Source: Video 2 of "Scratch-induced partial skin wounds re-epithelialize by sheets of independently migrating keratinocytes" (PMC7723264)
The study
The authors make small superficial scratch wounds with a needle in the back skin of living mice and film the epidermis by intravital microscopy under anaesthesia, to learn how keratinocytes in its different layers behave during repair.

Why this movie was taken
It lets single cells at different depths be followed in one view. The mice are R26-mTmG; R26-CreERT2: a low dose of tamoxifen makes scattered random cells express membrane-targeted GFP, and only these cells are shown. It is a single panel, a maximum projection through depth. Colour codes depth, not a second marker: blue is superficial (suprabasal layer), white intermediate, red deeper (basal layer); the key at top right runs from Z-level 1 to 12. The printed clock gives time after wounding, 16 to 24 h, with an image every 30 min. Scale bar 50 µm. The wound is not labelled in the frames, and its direction and distance are not given for this movie.

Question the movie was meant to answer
How do labelled keratinocytes at different depths behave over these hours after a scratch wound?

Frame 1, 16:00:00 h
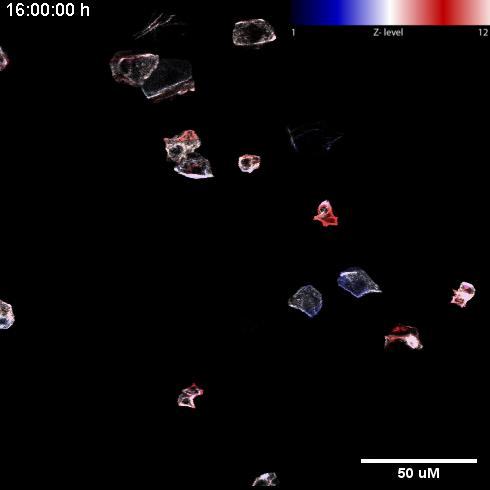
The mouse epidermis is a stratified sheet. Basal keratinocytes anchor to the basement membrane through integrins, divide, and send daughters upward, where they flatten, bind tightly through desmosomes and eventually cornify. A scratch breaks this barrier, and in other skin wounds nearby keratinocytes loosen their attachments and migrate while cells farther back divide. What is less clear is whether the layers move together or the upper cells ride on, or slide over, the basal ones. Sparse recombination addresses this by outlining individual cells with membrane GFP; the dark spaces between them are packed with unlabelled neighbours, not empty.

At 16 h the labelled cells already show the layer differences. Superficial, suprabasal cells are broad, thin polygons about 15–20 µm across, with smooth edges as expected of flattened, differentiating cells. Deeper cells are compact, about 10 µm wide, and several have angular corners or short projections, some spanning more than one depth level. These could be basal keratinocytes extending protrusions, or cells squeezed between neighbours or starting to leave the basal layer. Because R26-CreERT2 is not keratinocyte-specific, an occasional ragged cell might be an immune cell. One time point cannot show migration, and the wound's direction is unknown, so shape alone does not reveal polarity toward it.

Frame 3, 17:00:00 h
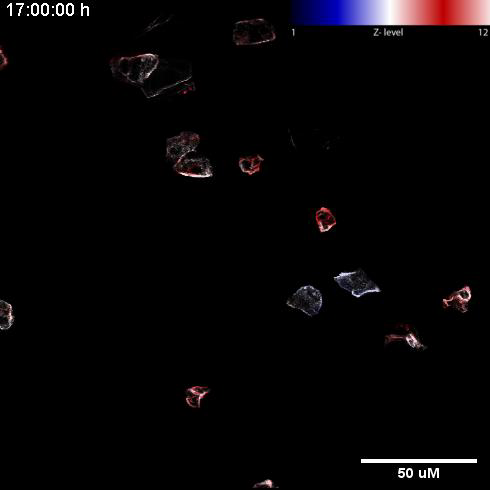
Deep keratinocytes are remodelling their outlines within an hour, while the broad suprabasal cells hold their place in the sheet. The clearest change is in the central deep cell. At 16 h it had a rounded body above an angular foot; by 17 h that has become one compact outline about 10 µm wide, shifted roughly 2–3 µm. Another deep cell, toward the edge of the group, extends a process and shifts about as far, and a third moves about 3 µm a different way. This fits actin-driven protrusion and retraction with adhesion turnover, though crowding by unlabelled neighbours could also deform them. With no shared heading yet, directed migration is not shown.

The suprabasal polygons move little beyond small changes at their corners, probably restrained by strong junctions. Nearly all cells read deeper and dimmer, suggesting focal drift rather than descent. The central cell's compaction gives no support to its having left the basal layer.

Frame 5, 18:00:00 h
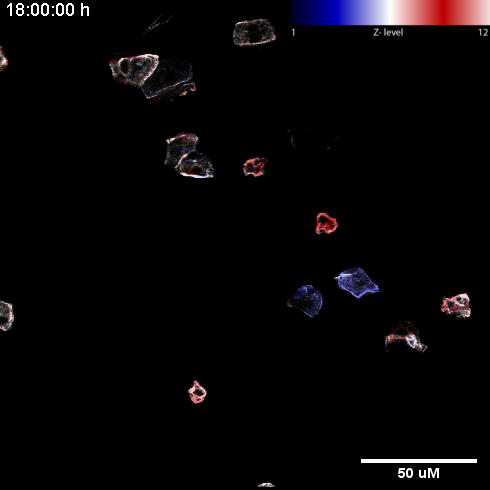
The deep keratinocytes keep reshaping while the suprabasal cells stay almost fixed, so at this scale the two layers are not rigidly locked together. The lower deep cell draws in its side process within 30 min, then forms a small peak elsewhere by 18 h. The cell at the edge of the group fills out its narrow process into a broad, compact body, and the central cell goes from oval to roughly triangular. Such turnover probably needs cycles of actin protrusion and contraction, with integrin and cell–cell contacts released and remade.

These cells shift about 1–3 µm in the hour. The edge and upper cells each hold roughly the heading they had at 17 h, adding up to about 5 and 3 µm since 16 h, so they are already translocating rather than only probing. Their headings differ from each other, and the lower cell turns nearly opposite to the edge cell, so there is individual motility without a common direction. The steady suprabasal polygons argue against sideways tissue drift as the cause.

Most cells now read shallower again, which supports focal drift rather than movement between layers.

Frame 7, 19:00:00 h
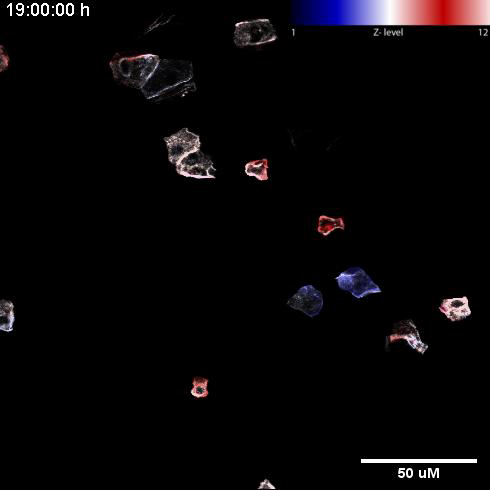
The deep keratinocytes show how protrusion becomes displacement, extending one side and drawing in the opposite side. The lower deep cell broadens its small peak into a blunt front while its rear retracts, so the whole cell advances about 2–2.5 µm within the hour. The central deep cell is at an earlier stage: its corner becomes a point by 18:30, then a neck with a flared tip, advancing about 3 µm while the rear follows by only about 1 µm. This order suits actin-driven protrusion, new adhesion at the front and then actomyosin pulling up the rear, although neither molecules nor adhesions are shown.

The lower and edge cells keep their own headings, and the upper cell continues on the course it has held since 16 h. The central cell turns by about 65° onto a path not far from the upper cell's. Each cell is therefore fairly persistent, but the group still lacks one direction and a common target remains unproven. The superficial polygons stay almost fixed, but one cell of the touching intermediate-depth pair expands its free edge by about 2 µm while keeping the shared border, so reshaping is not confined to the deepest cells.

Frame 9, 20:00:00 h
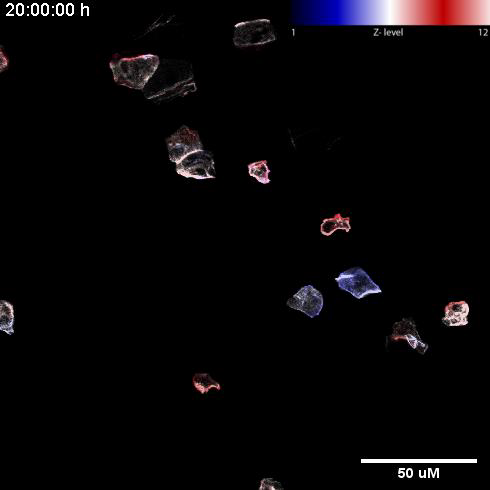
Three deep keratinocytes now extend toward the same side, the first hint of a shared bias in the deep layer. The central cell turns its flared tip into a working front: the neck thickens by 19:30, the tip advances about 3 µm, the rear follows by only about 1 µm, and the cell lengthens. A new side projection by 20 h suggests the front is still testing several paths, probably between unlabelled neighbours.

The lower deep cell adds a process that grows to about 5 µm, roughly at right angles to its earlier advance, while its body still moves about 2 µm the old way. It is probably repolarizing, so its earlier heading was not fixed. The upper deep cell advances about 1.3 µm on its steady oblique course, only partly toward that side. The compact cell at the edge of the group instead draws in a side process and moves about 2 µm another way, so coordinated migration toward the wound remains unproven.

The suprabasal polygons stay put, strengthening the case that deep cells move relative to them. Between these extremes, the spreading cell of the intermediate pair pushes its free edge out by another 1 µm or so.

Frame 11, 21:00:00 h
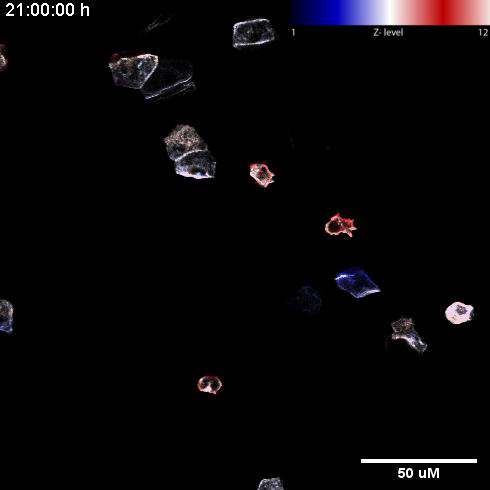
The deep keratinocytes now share a rough heading: all four that lie wholly in view move toward the same side, within about 70° of each other. Their speed, about 2 µm/h, is no higher than before, so what changes is direction. The central cell completes the cycle it began at 19 h. Its front advances about 2.5 µm, the rear now follows by about 2 µm and the neck fills in, as expected if actomyosin contraction and rear detachment are catching up with protrusion. Its front also splits into several short spikes, so it is still probing.

The lower cell shifts toward its 20 h side process, then absorbs it: its rear advances about 2 µm, its front only about 0.5 µm, and it rounds up, supporting repolarization. The upper cell advances 1–2 µm behind small new spikes. The edge cell, the exception at 20 h, joins by 1–2 µm while becoming smoother and brighter; what this rounding means is unclear.

The suprabasal polygons stay within about 0.5 µm, so the deep cells are moving beneath them. The intermediate pair now covers about 80 µm² more than at 18 h, because one cell keeps spreading along a widened shared border. One superficial cell nearly fades out, probably through focal drift rather than shedding. The wound's position remains unknown.

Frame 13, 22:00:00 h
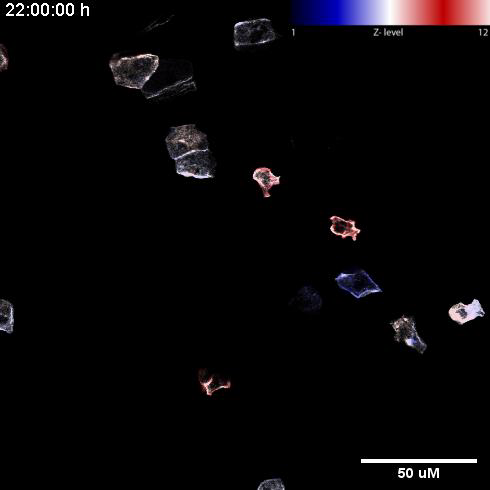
The deep keratinocytes keep the heading they shared at 21 h, so the bias now persists for a second hour. The central cell translocates almost whole: its spiky front and its rear each advance about 2 µm, so protrusion and retraction now nearly balance. The upper cell advances about 3 µm but splits its front, growing a foot of about 4 µm at an angle to its forward point. The edge cell ends its rounded phase without dividing: a small ragged protrusion at 21:30 becomes a broad lobe about 4–5 µm ahead, with the rear following by under 2 µm. The lobe reads shallower than the body, perhaps passing over a neighbour.

The lower cell shows a bright membrane across its middle at 21:30, then a branched outline by 22 h. Its 21 h rounding might have been mitotic, with this as cytokinesis. But a similar line crossed its body at 16–17 h and led to no separation, so a fold, or two cells lying together, fits as well.

The suprabasal polygons hardly move. Beside them, an intermediate-depth cell loses the deep side arm it had kept since 16 h, by 21:30, while its broad part spreads on the other side. It is probably rearranging its footing between layers, though depth drift may expose a different plane.

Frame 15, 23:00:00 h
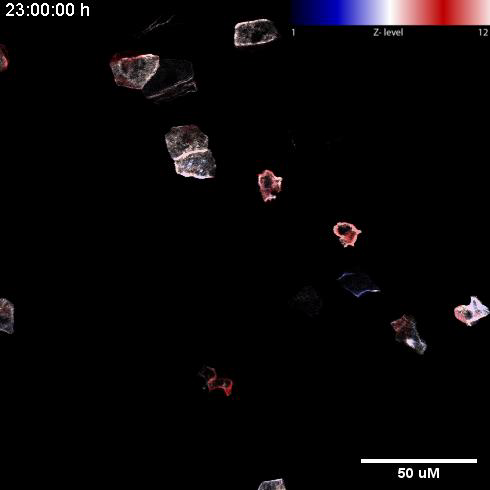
The deep keratinocytes keep migrating in the same general direction but steer as they go, apparently by choosing among competing protrusions. The upper cell had split its front at 22 h. Its foot now advances about 2 µm and widens as the body fills it, while the other point gains only about 1 µm. The central cell turns the same way: its original forward point stalls, spikes on its flank advance about 3 µm, and a trailing process still stretched out at 22:30 is drawn in by 23 h. This suggests delayed rear detachment followed by contraction. Similar turns in two separate cells could reflect a common cue or shared paths between neighbours.

The edge cell keeps its own straighter course, with its rear advancing about 2.5 µm behind a pointed lobe that still reads shallower than its body. The lobe now reaches the border of the imaged field, so its full extent is hidden.

The lower cell now has a compact deep part joined by a narrow waist to a fainter, shallower rear. Two daughters, two adjoining cells or one stretched cell all remain possible.

Suprabasal polygons stay in place; their changing depth readings again suggest focal drift.

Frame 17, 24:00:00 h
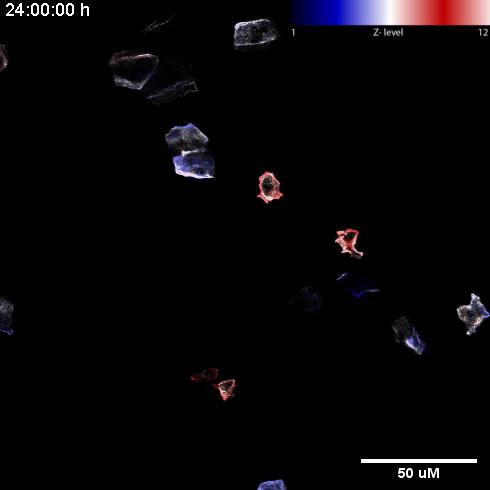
The deep keratinocytes keep migrating, each in its own phase of the cycle, while the lower one has come apart into two bodies. Its narrow waist is gone by 23:30, and at 24 h two outlines stand clear of each other. The compact part advances about 2 µm, while the fainter one stays behind and extends a short process the other way. A simple tail would more likely be drawn in, so cytokinesis around 21:30–22 h is a good candidate. Two touching labelled cells that have now parted would look much the same, and without a nuclear marker a fragment or thin hidden bridge also remains possible.

The central cell turns its flank spikes into one leading process, reaching forward about 3–4 µm by 23:30 and slower afterward; its rear follows by nearly 3 µm and broadens. The upper cell absorbs its side point and advances only about 1.5 µm, as though pausing between fronts. The edge cell, partly cut off by the border of the field, becomes star-shaped, so its straight course gives way to probing several paths.

Suprabasal outlines remain nearly fixed: through 24 h, deep cells move beneath a stable upper layer. Without the wound's position, their target stays unproven.

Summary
The epidermis renews itself as basal keratinocytes send cells up into flat, tightly joined suprabasal layers. Here, 16–24 h after wounding, these layers behave differently. The deep cells are already moving at about 2 µm/h from 16 h and keep near that pace, slightly faster at the end. What changes is direction: until about 19 h each follows its own path while extending and withdrawing processes, around 20 h three extend toward one side, and from 21 h the four deep cells wholly in view move toward broadly that side. Their cycle of front extension, widening and rear retraction fits actin-driven protrusion, new adhesion and actomyosin contraction, none of which is labelled. From 22 to 24 h they steer among competing protrusions, and one comes apart into two bodies. Net displacement over 8 h is about 9–16 µm. Some intermediate-depth cells spread in place. Meanwhile, the most superficial polygons keep their outlines and positions, presumably held by junctions. Deep cells therefore rearrange beneath a coherent upper sheet, which could preserve barrier cover while basal cells are redistributed.

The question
The movie answers it partly. It clearly shows different behaviour by depth: comparing 16, 20 and 24 h, the upper, central and lower deep cells shift about 14–16 µm, while nearby suprabasal polygons stay within about 0.5 µm. Frames from 20 to 24 h best show aligned migration. The net headings share a side but spread over roughly 75°, so this is a loose bias among very few cells. Migration toward the wound cannot be judged here. In the study's companion movie with the wound in view, several labelled suprabasal cells likewise stay within about 1 µm over these hours; basal cells vary, one moving about 20 µm toward the wound and others hardly at all. Unwounded skin is needed to show that injury causes the movement. Suprabasal cells nearer a wound may move: in larger punch wounds they loosen E-cadherin contacts and migrate with the front (PMC8492311). Depth drift, and a depth key that is pale both mid-stack and at its deepest end, limit claims about layer identity.

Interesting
1. The lower deep cell may divide while migrating: it rounds at 21 h, has a bright midline at 21:30, a waist at 23 h and is two outlines by 23:30. A similar inner line at 16–17 h means it could instead be two touching cells parting. In punch-wounded tail skin, cells within 500 µm of the front took up no BrdU from day 2 to 7 (PMC5339881), whereas the study's Fucci2 movie shows S/G2 nuclei beside the wound, though fewer than farther back. Uncertain; an H2B reporter and longer imaging would decide.

2. The upper cell of the touching intermediate pair spreads steadily from 18 to 21 h, adding about 80 µm² and straightening the shared border, and a neighbour of the polygons loses its deep arm by 21:30 as it broadens. Both may be settling into the suprabasal sheet. The edge cell also reads shallower by 22–24 h while three deep cells remain deep, perhaps beginning to delaminate, but a stationary intermediate polygon drifts shallower too. Low confidence; a basement-membrane reference and keratin 14/keratin 10 reporters would test these.

3. The upper and central cells turn similarly around 23 h by favouring one of several protrusions. Common guidance or neighbour packing could explain this. The turns are fairly clear, their cause uncertain; labelling all membranes and imaging Rac activity would help.

